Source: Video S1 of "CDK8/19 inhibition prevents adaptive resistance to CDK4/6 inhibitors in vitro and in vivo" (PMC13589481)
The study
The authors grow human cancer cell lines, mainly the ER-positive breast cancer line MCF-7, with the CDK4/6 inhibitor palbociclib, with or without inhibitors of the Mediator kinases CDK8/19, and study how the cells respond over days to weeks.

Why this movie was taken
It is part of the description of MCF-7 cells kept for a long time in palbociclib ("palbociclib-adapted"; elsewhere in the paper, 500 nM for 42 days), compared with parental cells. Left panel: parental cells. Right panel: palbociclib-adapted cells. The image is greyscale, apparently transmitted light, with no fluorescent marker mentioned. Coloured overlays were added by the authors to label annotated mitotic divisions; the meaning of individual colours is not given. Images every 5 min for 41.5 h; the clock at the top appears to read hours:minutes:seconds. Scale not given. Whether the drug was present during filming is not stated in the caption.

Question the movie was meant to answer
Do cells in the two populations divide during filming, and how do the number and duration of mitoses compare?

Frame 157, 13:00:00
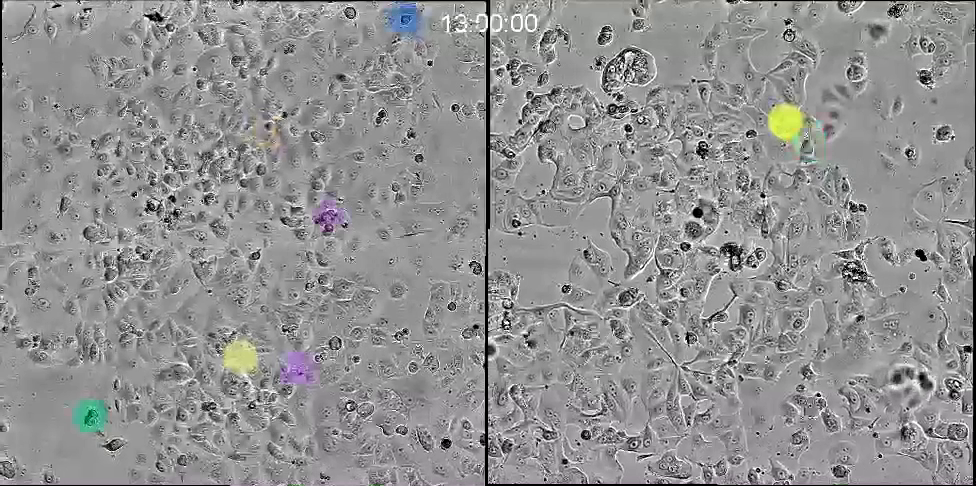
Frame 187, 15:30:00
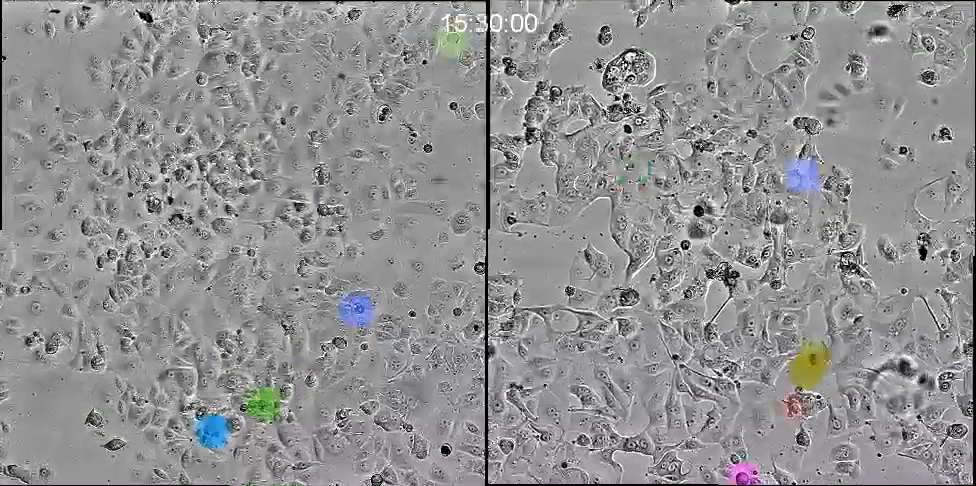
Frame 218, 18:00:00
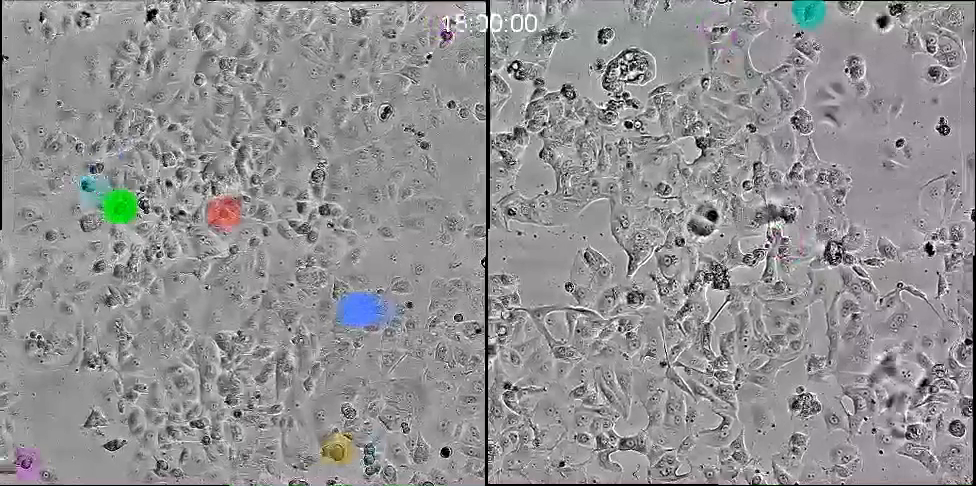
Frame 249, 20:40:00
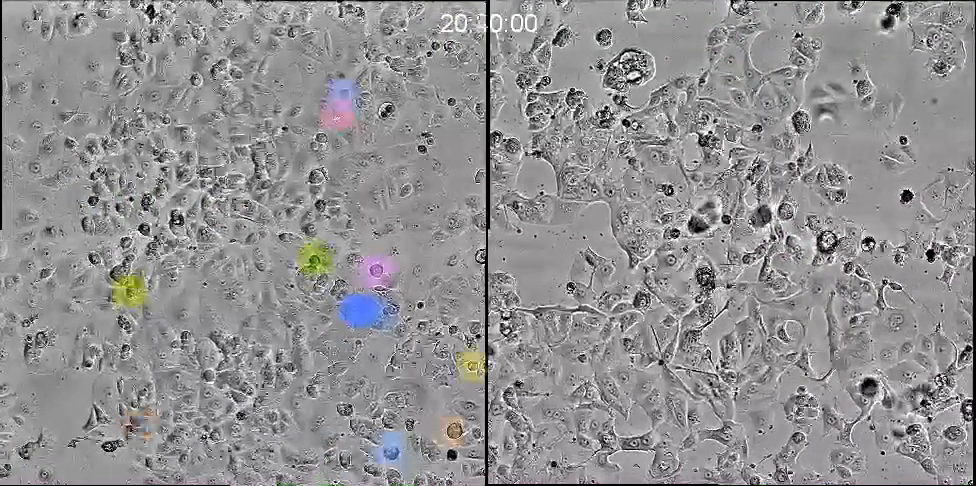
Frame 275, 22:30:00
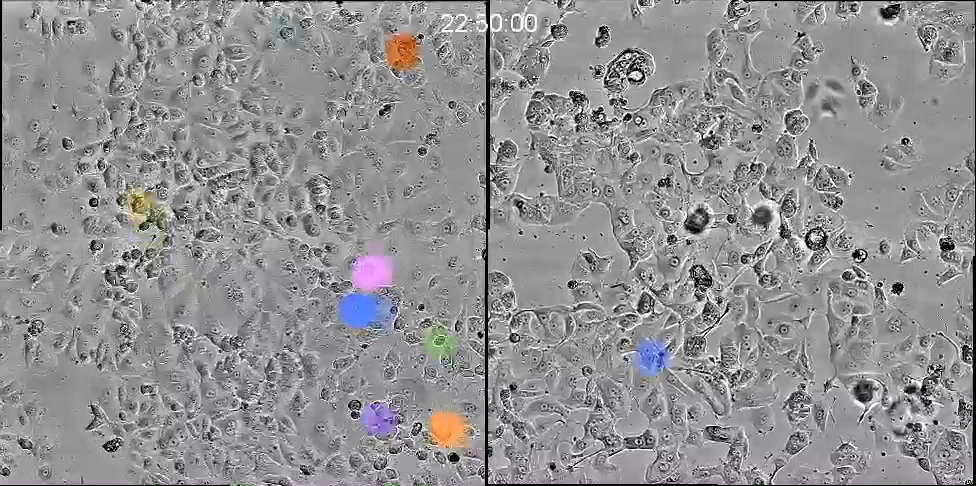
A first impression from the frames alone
Adapted islands retract and lose spread area over the same period that their divisions fall, while the parental sheet fills in. Seen: the initially broad adapted cells draw in, their outlines sharpen and bare gaps merge, most clearly after about 18 h, while most nuclei remain intact. The parental sheet closes most of its gaps. Adapted divisions should add cells, so widening gaps imply smaller spread area per cell, cell loss, or both. Inference: higher contractility, weaker substrate adhesion, reversal of an enlarged drug-arrested shape, or culture stress could explain it. The similar timing suggests a possible common cause, but does not establish one.

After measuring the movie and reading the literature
Drug-adapted cells pull back as divisions fall
In one film of one dish, palbociclib-adapted breast cancer cells show 27 of 31 traced divisions in the first 18 hours and their bare dish area doubles from 8% to 16%, while untreated cells keep dividing and fill their gaps; why is untested.

What could not be tested comes first. I could not count nuclei over the field, so spread area per cell is unknown. There is one dish per population, and drug during filming is not stated.

The observation itself holds. The file refreshes every 30 frames, which alters texture, so I measured bare dish only at refresh frames. From 10 h to 40 h the adapted field goes from 8% to 16% bare, the parental field from 10% to 1%. Bare area rises in 4 of 4 adapted quadrants and falls in 4 of 4 parental ones. In finer tiles it rises in 19 of 36 adapted tiles, is flat in 16 and falls in one: the change is at island edges, not everywhere. Thresholds, contrast scaling and drift do not explain it. Sharper outlines are partly an image effect, as contrast rises in both panels.

Traced divisions start before 18 h in 27 of 31 adapted cases and 43 of 101 parental ones (p about 1e-5). I miss about a third of the adapted events that the paper counts. Labels continue to frame 433, and two late regions show no obvious unlabelled division. Bare area starts to rise at about 14 h (bootstrap about 10 to 18 h), steepest at 20-25 h, so which change comes first is open.

The gaps have several sources. The one cluster measured lost about a quarter of its area without a labelled division, and one cell rounded up on a long fibre. Cells also crawl together. Dark compact objects rise from 43 to 99, but double in the parental panel too, from 19 to 44. One large island stays spread. The reader's proposal of smaller area, loss or both is thus partly supported; a common cause is not shown.

The paper pools mitoses over 41.5 h (Fig. S6C); in the text and in Figs 1, 4, S1, S2 and S6 I found no timing or retraction. Replated adapted cells regain drug sensitivity, so fresh drug could stop divisions, though palbociclib enlarges cells. Stress in one dish is at least as likely. The nearest paper, PMC8922273, times MCF-7 mitoses around palbociclib treatment and washout but not in adapted cells.

What remains is a caution: the pooled count hides a strong fall within the film. Labelled nuclei, fresh-medium controls and replicate wells would tell biology from stress.

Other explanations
Probabilities here are for the trigger and sum with the above; drug withdrawal and specific adhesion change lie within 'drug level' and 'other'.
1. Fresh drug re-arrests cells (within 0.3). For: replated adapted cells have nearly parental sensitivity (Fig. 1F,G); cells past the G1 block would finish, then mitoses stop (established knowledge). Against: drug during filming unstated; palbociclib raises scatter, i.e. size (Fig. 4C, S6A), which does not predict retraction.
2. Drug withdrawal reverses enlarged shape (small part of 0.3). For: could shrink cells. Against: released cells should enter division, but traced divisions fall to 4 after 18 h; PMC8922273 reports delayed or prevented mitosis after washout, so not excluded.
3. Contractility or adhesion change specific to adaptation (within other, 0.1). For: retraction fibre, rounding. Against: no marker or inhibitor; the paper says pseudo-senescent cells are hard to dissociate by trypsin.
4. Clustering of sparse cells (0.2). For: cluster A assembles from separate cells. Against: it then loses area, and single-cell rounding occurs. The sparse parental corner fills (0.160 to 0.014), but those cells divide, so it is not a matched control.
5. Culture or imaging stress (0.4). For: compact objects rise in both panels, adapted from a higher base. Against: parental divisions continue.
6. Drift, focus or compression, below 0.05: small shifts, keyframes only, opposite signs in the two panels.

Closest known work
Nearest: PMC8922273 (opened, passages): time-lapse of MCF-7 mitotic entry after palbociclib addition and washout, with entry prevented or delayed after prolonged arrest. Same line and kind of change; differs in drug-naive cells treated up to 7 days, and no spread area in passages read. Left as new: within-film fall of divisions in 42-day adapted cells together with retraction. PMC13589481 (source, opened): pooled mitosis and cell size only. PMC12747521 (opened, passages): resistant cells grow slower on drug, at parental rate when withdrawn; no spread area read. PMC9932145 (opened, passages): resistant cells bigger, reduced or mislocalised E-cadherin, more migration; static. PMC6756094 (opened, passages): lysosomal palbociclib is released after washout. PMC12838639 (opened, passages): resistant cells senescent-like with epithelial morphology; static. Searches for retraction or spreading with CDK4/6 inhibitors gave no direct match in titles and openings.

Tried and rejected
Per-frame coverage without keyframe control (codec sawtooth). Template nucleus counting (failed) and by-eye tile count (not reliable). Drift or focus as cause. Annotation stopping early as full explanation (labels to frame 433; no obvious unlabelled division in two sampled regions). Pure shrinkage at constant number (not supported). Field-wide retraction (narrowed: 19 of 36 tiles).

